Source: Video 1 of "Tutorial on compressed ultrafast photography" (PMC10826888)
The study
A tutorial on compressed ultrafast photography (CUP), which records a changing scene as one or a few coded 2D snapshots in a single exposure and then computes a movie from them. The authors supply code and test reconstruction methods on simulated data.

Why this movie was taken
It is a computer simulation, not a new biological experiment. The source video comes from the public "Mouse Embryo Tracking" database; no genotype, treatment or fluorescent marker is given. Five panels show the same frame, left to right: ground truth; PnP-ADMM (an iterative algorithm) single view; PnP-ADMM dual view; D-HAN (a neural network) single view; D-HAN dual view. Single view uses only a coded, time-sheared snapshot; dual view adds an uncoded time-integrated one. Colour is normalized intensity (black low, through red and yellow, to white high), not a label; the colour bar's tick labels differ between the first and last frames. There are 25 frames, each scene 256 × 256 pixels. Frame numbers are printed; real time interval and spatial scale are not given.

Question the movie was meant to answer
What happens in the embryo over these frames, and how does each reconstruction compare with the ground truth in intensity, detail and shape?

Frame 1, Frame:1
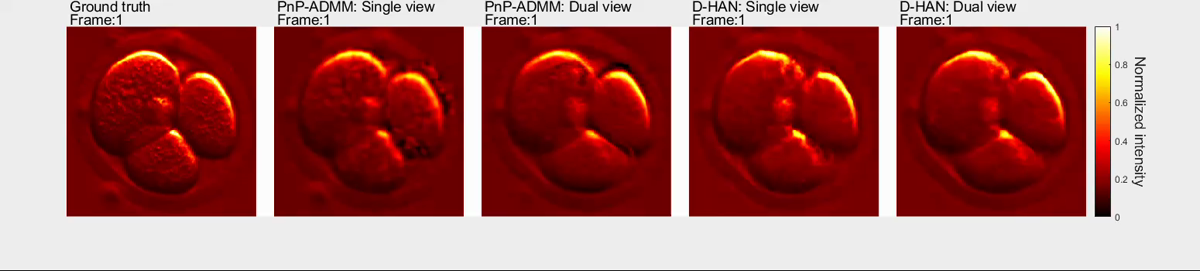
This is a cleavage-stage mouse embryo, whose blastomeres divide the egg's cytoplasm into smaller cells with little or no overall growth, inside a glycoprotein coat, the zona pellucida. Each division needs a spindle to separate chromosomes and an actomyosin ring to pinch the cortex. In mouse embryos generally, the two-cell blastomeres divide out of step [PMC5062000], giving a brief three-cell stage.

Three blastomeres are visible here, one clearly larger than the other two, within the faint ring of the zona. The embryo is therefore probably at that three-cell stage, with the two smaller cells as sisters and the large one still to divide, although a fourth cell could lie out of focus. The large cell is rounded, with granular cytoplasm and a small bright feature near its inner side that I cannot identify. Bright rims on one side of each cell suggest relief-type optical contrast, so intensity does not report a molecule.

The simulation tests whether compressed capture preserves this anatomy. All reconstructions keep three cells but lose most cytoplasmic granularity. Single-view PnP-ADMM adds dark mottling around the upper small cell, yet is the only one to draw the lower small cell as compact as it really is. Both dual-view results and, with a ragged rim and cleft, single-view D-HAN spread it too far beneath its neighbour.

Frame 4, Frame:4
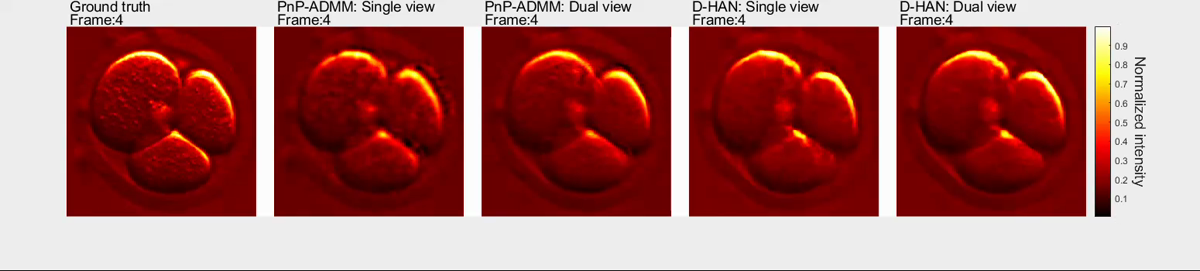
The lower small blastomere is changing shape or orientation inside the zona while its neighbours stay nearly still. In the ground truth it begins compact and becomes a broad, smooth oval, its free end extending beneath the other small cell. Most of this happens by frame 3, with less added by frame 4. Blastomeres don't grow this fast, so the larger outline is probably the same volume redistributed. If this is a newly formed sister, its cortical tension may be falling after cytokinesis, letting it relax and spread along its neighbours; rolling or tilting within the zona would look similar. The large cell stays round, with no furrow.

Single-view PnP-ADMM follows the spreading, though blurred and mottled. Both dual-view results already show the broad cell at frame 1 and barely change, probably because the time-integrated snapshot pulls them toward an average. Dual-view D-HAN therefore looks tidy but hides the movement.

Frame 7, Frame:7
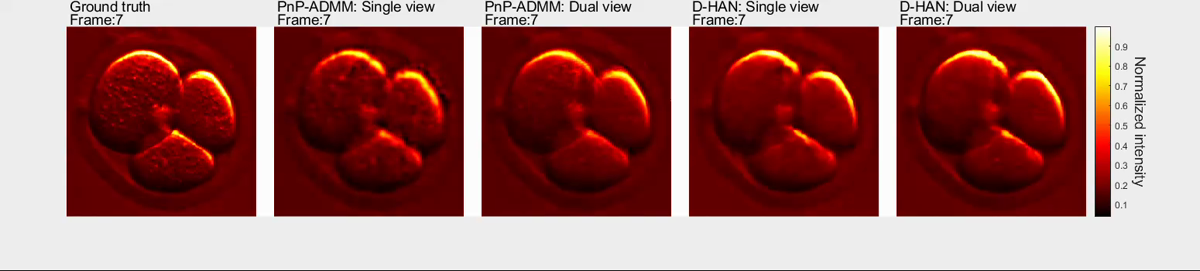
The embryo has nearly settled: the lower blastomere's rapid change has slowed to a slight further extension of its free end beneath its neighbour, mostly by frame 5, along a fairly straight facing edge. This slowing fits a cell relaxing toward mechanical balance, its cortical tension set against the neighbours and the zona, though a roll coming to rest would look similar. Strong adhesion need not be involved, since in mouse embryos E-cadherin-driven compaction normally begins at the eight-cell stage. The large cell remains round and unfurrowed, so it shows no sign of cytokinesis. Its granules keep almost the same pattern from frame 5 to frame 7, so its cytoplasm is not streaming and the focus is steady. The lower cell's granules rearrange more over the same frames, as expected if that cell is still relaxing or rolling.

Single-view D-HAN turns a patchy lower-cell rim into a nearly continuous one, although the true rim was already continuous at frame 4, so this is delayed recovery rather than membrane assembly. Dual-view shapes now match better because the cell has approached the shape they showed all along. The overall darkening at frame 7 accompanies a changed intensity scale.

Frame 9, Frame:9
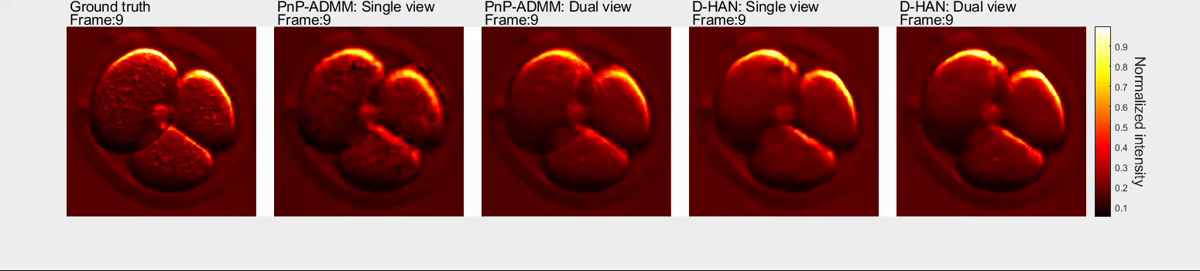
The embryo is holding its shape: the lower blastomere has stopped extending, and its free end stays beneath its neighbour to within frame-to-frame jitter. This is what the settling would lead to if cortical tension, neighbours and zona are now roughly in balance, but it does not separate relaxation after division from a finished roll. The large cell remains round and unfurrowed, so it is either still in interphase or in mitosis before cytokinesis; these frames cannot say which. Its granule pattern, nearly fixed until frame 8, loosens by frame 9. That could mean its interior is reorganizing, but the other cells' patterns loosen too, so a focus shift is possible. The bright feature on the large cell's inner side persists and is therefore probably a discrete structure rather than passing granules, perhaps an out-of-focus polar body.

Single-view PnP-ADMM adds dark gaps under the large cell's rim and in the lower cell, and kinks the lower cell's free end. The ground truth lacks these, so they are not vacuoles or blebbing. Both D-HAN results have clean outlines but give the lower cell a rounded shoulder where the true large cell still overlaps it, so their tidiness hides a shape error.

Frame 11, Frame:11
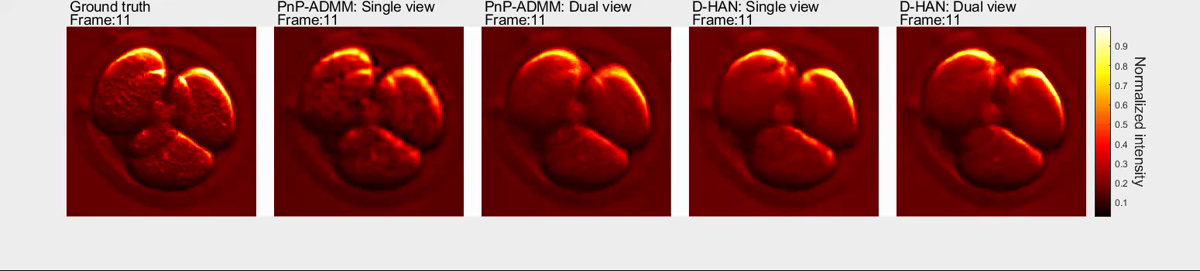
The embryo's pause has ended, and the large blastomere is now probably dividing. In the ground truth its cleft side narrows at frame 10, and by frame 11 its outer margin beside the lower cell has pulled back by about a sixth of the cell's height, leaving behind a rounded lobe that overlaps the lower blastomere. The lobe sits where the large cell already overlapped that neighbour, so it is probably part of the dividing cell rather than a bulge of the lower one. At the same time a short bright edge runs into the large cell from the widening cleft, and a second short edge appears in the upper small cell. Three edges arising together suggest one new cell surface, drawn in by an actomyosin ring and crossing its neighbours at another depth. Rotation of a previously hidden cell into view could look similar. The bright inner feature fades at the same step, weakening my polar-body suggestion.

Single-view PnP-ADMM, though mottled, recovers the new edge and the abruptness of the change. Both dual-view results and single-view D-HAN largely miss the edge and spread the change over several frames: smoothness again hides a real event.

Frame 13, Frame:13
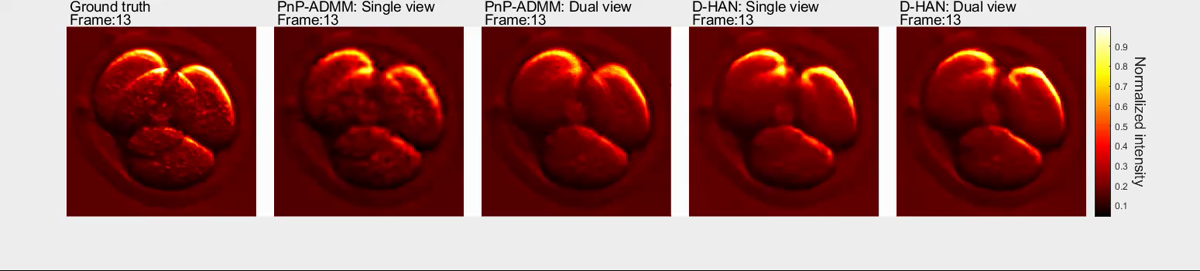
The large blastomere has probably divided into two daughters lying at different depths. Its short inward edge has become a long curved boundary, most of it by frame 12. This boundary, the inner edge of the upper small cell and the oblique edge crossing the lower cell fall on one oval about the size of the neighbouring blastomeres. Relief contrast agrees: the oval's upper edges are bright and its lower edge is dark, as for a single rounded cell. The three edges are therefore best read as one fourth cell overlapping the other three, not as three cells furrowing at once.

This fits a three-cell embryo completing its second round of cleavage. Four-cell mouse embryos typically pack as a tetrahedron inside the zona [PMC7864451], which would look like this from above. A hidden fourth cell rolling into view is still possible, since no spindle or separated chromosomes can be seen, but the large cell's outline shrank just as the new one appeared, which favours division.

Single-view PnP-ADMM captures the upper part of the first boundary and blurs the lower edge. Dual-view PnP-ADMM and both D-HAN results still show largely undivided cells.

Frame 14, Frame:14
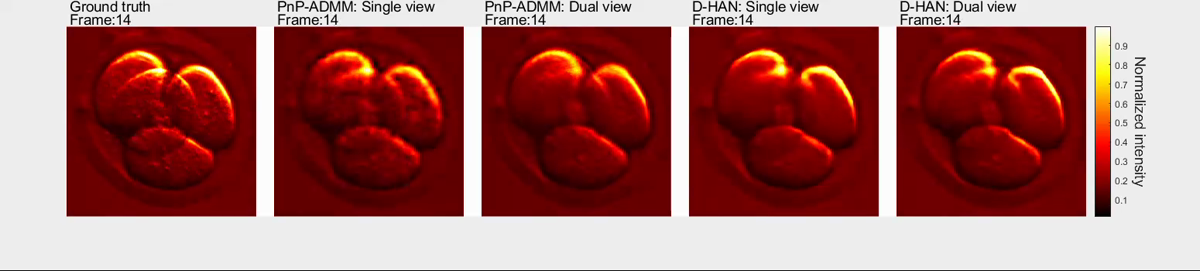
The probable fourth cell is still settling after its appearance. In the ground truth its boundary inside the large blastomere's remaining daughter moves a little farther from the cleft, while its edges in the upper small cell and the lower cell draw back slightly. The whole outline is therefore shifting toward its likely sister, as a new daughter might when cortical tension relaxes and sister contact widens, although a small roll would look the same. A granule pattern would not move as one outline, so this is a real cell surface.

The oblique edge in the lower cell loses its far part but stays clear near the large cell, and it moves rather than deepening. That suits the rim of an overlapping cell better than a furrow in the lower blastomere, whose own outline is nearly unchanged.

Single-view PnP-ADMM keeps the boundary near the cleft but blurs it farther in. Of all the reconstructions it alone keeps a clear trace of the fourth cell's lower edge, although other streaks in its lower cell fade. The rest still miss most of the outline.

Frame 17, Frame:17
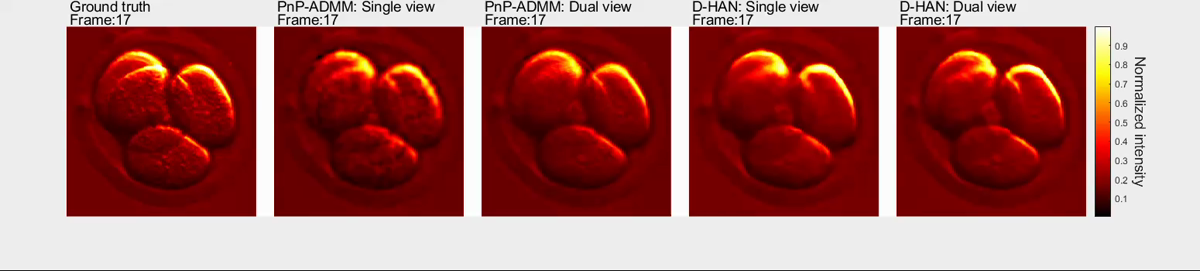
The fourth cell goes on sliding or spreading across its likely sister, but more slowly. In the ground truth its curved boundary moves away from the cleft, mostly by frame 15, and has covered about a fifth of a cell width since frame 12, narrowing the strip of sister cell left beyond it. The edges over the upper small cell and the lower cell stay in place or draw back slightly. Sisters widening their contact after cytokinesis would do this, and so would a slow roll toward closer packing inside the zona. All three visible cells have internal edges because the one cell overlaps them, so these are not signs of division toward the eight-cell stage. The lower cell's free end draws back very slightly, perhaps as that cell rounds or turns.

Single-view PnP-ADMM shows the boundary best at frame 15, then smears it into the outer rim by frame 17 and adds dark patches in the lower cell. The true boundary has moved nearer the rim but stays distinct, so this is not daughters fusing. Dual-view D-HAN now shows the upper small cell's inner edge at nearly its true contrast, a few frames late; the other boundaries stay weak.

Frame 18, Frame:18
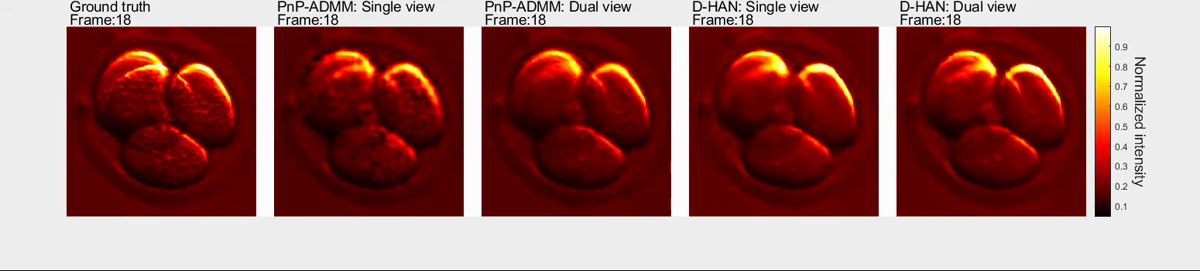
The embryo stays in its four-cell-like packing, with no further cleavage or separation visible over this single frame. In the ground truth, the fourth cell's curved boundary and its edge in the upper small cell persist, and its lower edge, now faint, shifts only marginally, so the slide toward its sister has nearly stopped. That suits cells approaching mechanical balance inside the zona, but does not by itself separate new daughters from cells that rolled into place. The lower blastomere keeps its oval form and shifts very slightly away from its free end, no more than a small roll or drift.

Single-view PnP-ADMM loses part of the lower cell's rim near the large cell and adds dark spots beneath it. The true cell has no matching gap, so these are not vacuoles or a broken cortex. The dual-view results and single-view D-HAN keep smooth outlines but still soften or omit most of the curved boundary, although dual-view D-HAN keeps the upper small cell's inner edge clear. The slight overall darkening reflects intensity scaling, not the cells.

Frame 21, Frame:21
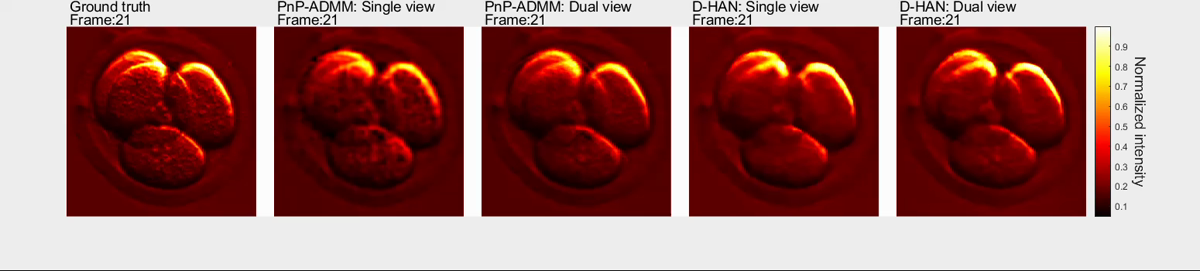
The embryo remains in a quiet phase: its cells hold their contacts, with no new division or separation. In the ground truth, the fourth cell's curved boundary has almost stopped moving, while its lower edge continues to withdraw slowly from over the lower blastomere. An edge that stays visible while its position creeps is a lasting cell surface, not a brief cortical fold or an advancing furrow. The slow movement fits two cells easing past each other as they pack. The blastomeres also keep rounded outlines and an open cleft, so this is not compaction, in which cells flatten against each other and their boundaries become hard to see. The lower cell's free end draws back a little more, through slight rounding, turning or drift.

Single-view PnP-ADMM again separates the curved boundary from the outer rim and shows the upper small cell's inner edge more clearly by frame 21, but punches dark spots into the lower cell; dual-view PnP-ADMM adds a weaker one beneath the same cell's rim. The ground truth lacks these, so they are not vacuoles. All four reconstructions now show some split between boundary and rim, though the dual-view and D-HAN results leave the lower edge weak.

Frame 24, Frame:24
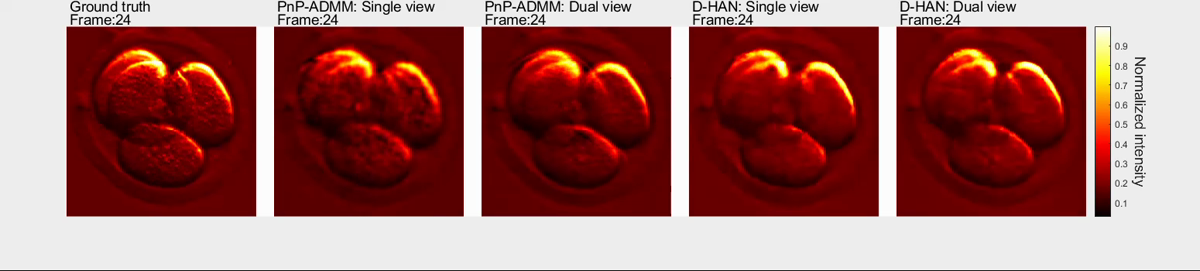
The embryo stays mechanically quiet: its blastomeres hold their contacts and rounded outlines, with no new cleavage, separation or compaction. In the ground truth, the fourth cell's curved boundary and its edge in the upper small cell stay in place, while its lower edge creeps slightly farther off the lower cell. Tension in each cortex, contact with neighbours and confinement by the zona are probably close to balance. The granules largely keep their pattern from frame to frame, with only local shifts, whereas their arrangement was lost during the rapid change at frames 10–12. The cytoplasm has therefore calmed along with the cell outlines, as expected once a division is over, although rotation that has come to rest would do the same. Without visible nuclei, division is the favoured reading, not a proven one.

Single-view PnP-ADMM keeps the curved boundary, but blurs the upper small cell's inner edge again. The dark spot in its lower cell shrinks by frame 24 without a matching change in the true cell, which supports reconstruction error. Dual-view PnP-ADMM keeps a dark patch beneath that cell's upper rim. Both D-HAN results keep clean outlines, but still understate the internal boundaries and granules.

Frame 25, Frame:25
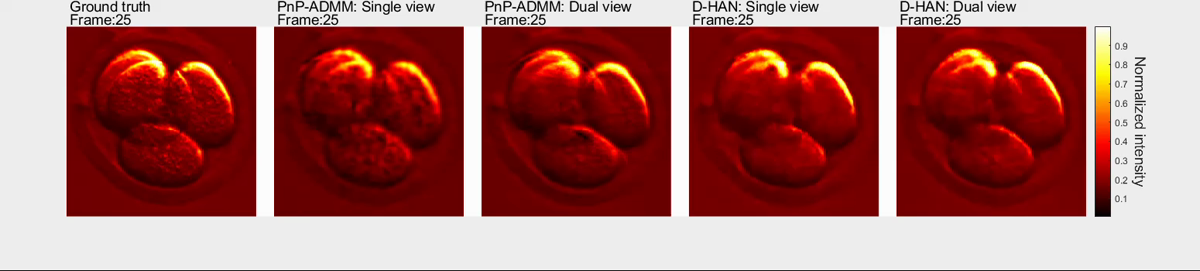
The embryo ends the movie with four cell outlines overlapping in depth, and no new division, separation or compaction in this last step. In the ground truth, the fourth cell's curved boundary persists and its edge in the upper small cell looks much as before. Overall, the embryo shows an early spreading or roll of the lower cell, a pause, then the large cell's abrupt change at frames 10–12, followed by a slow shift of the new outline toward its likely sister. The simplest account is second cleavage of the large blastomere followed by relaxation into a tetrahedral packing. Without nuclei, completed cytokinesis remains unproven, and a hidden cell rolling into view is the main alternative.

Single-view PnP-ADMM adds a dark hook near the large cell's inner side and more spots in the lower cell, while dual-view PnP-ADMM darkens beneath that cell's upper rim; neither matches a true structure. Both D-HAN results keep smooth outlines but understate the internal boundaries and granules. The small scale shift is not a cellular change.

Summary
A cleaving mouse embryo divides its cytoplasm into blastomeres by mitosis and actomyosin furrowing, with little overall growth. Cortical tension, cell contact and the zona pellucida then determine how the cells pack.

The movie opens with one large and two smaller blastomeres visible, probably the three-cell stage produced by out-of-step second cleavages [PMC5062000]. Over frames 1–5, mostly by frame 3, the lower small cell becomes a broad oval, by relaxing after division or by rolling. The embryo is then quiet to about frame 9.

At frames 10–12 the large cell's outline shrinks abruptly while three new edges appear, one inside each visible cell. Together they trace a single oval of blastomere size. The simplest reading is that the large cell divides and one daughter overlaps the other three cells, completing a tetrahedral four-cell embryo, the usual mouse packing [PMC7864451]. A hidden cell rolling into view remains possible. Over frames 12–17 the new outline shifts toward its likely sister by about a fifth of a cell width, then only creeps. No compaction is visible. Without nuclei or a time scale, mitotic stage and speed remain uncertain.

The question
The movie answers the question partly. The embryo rearranges twice, at frames 1–5 and 10–12, but division is not proven. No reconstruction matches the ground truth throughout. Single-view PnP-ADMM follows the timing of both changes best, including the abrupt step between frames 10 and 11, but mottles intensity and adds false dark gaps (frames 9, 18, 25). Dual-view PnP-ADMM and dual-view D-HAN keep mostly clean outlines but show the lower cell already spread at frame 1. They and single-view D-HAN smear the later event over several frames, starting too early and showing the new boundaries late. All lose most granules. The movie displays no error measure. Compared with the displayed truth inside the embryo, average intensity errors are similar, about 5% of the display range; single-view PnP-ADMM is lowest at frames 9–13, and the dual views are lowest at frames 18–25, when little moves.

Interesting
First, the fourth outline appears within about two frames and then slides across its likely sister. This could be fast cytokinesis followed by widening sister contact, or cell rotation. I favour division, because the large cell shrinks at the same step. Labelled histone and membrane imaged in 3D, with known frame intervals, would show whether chromosomes separate first.

Second, the lower cell spreads quickly, then stops. If it is a new sister, its cortical tension may fall after division; rolling fits too, so my confidence is low. Tracking surface beads would separate rolling from spreading, and micropipette aspiration would measure tension.

Third, the bright feature on the large cell's inner side persists through frame 10 and fades at frame 11, as that cell changes shape. The large cell's granules, almost fixed over frames 5–8, also lose their pattern by then. The feature might be a polar body, a contact point or a nuclear structure dispersing at mitosis. The timing is suggestive, but confidence is low. DNA and nuclear-envelope labels with focal stacks would identify it and rule out a focus shift.

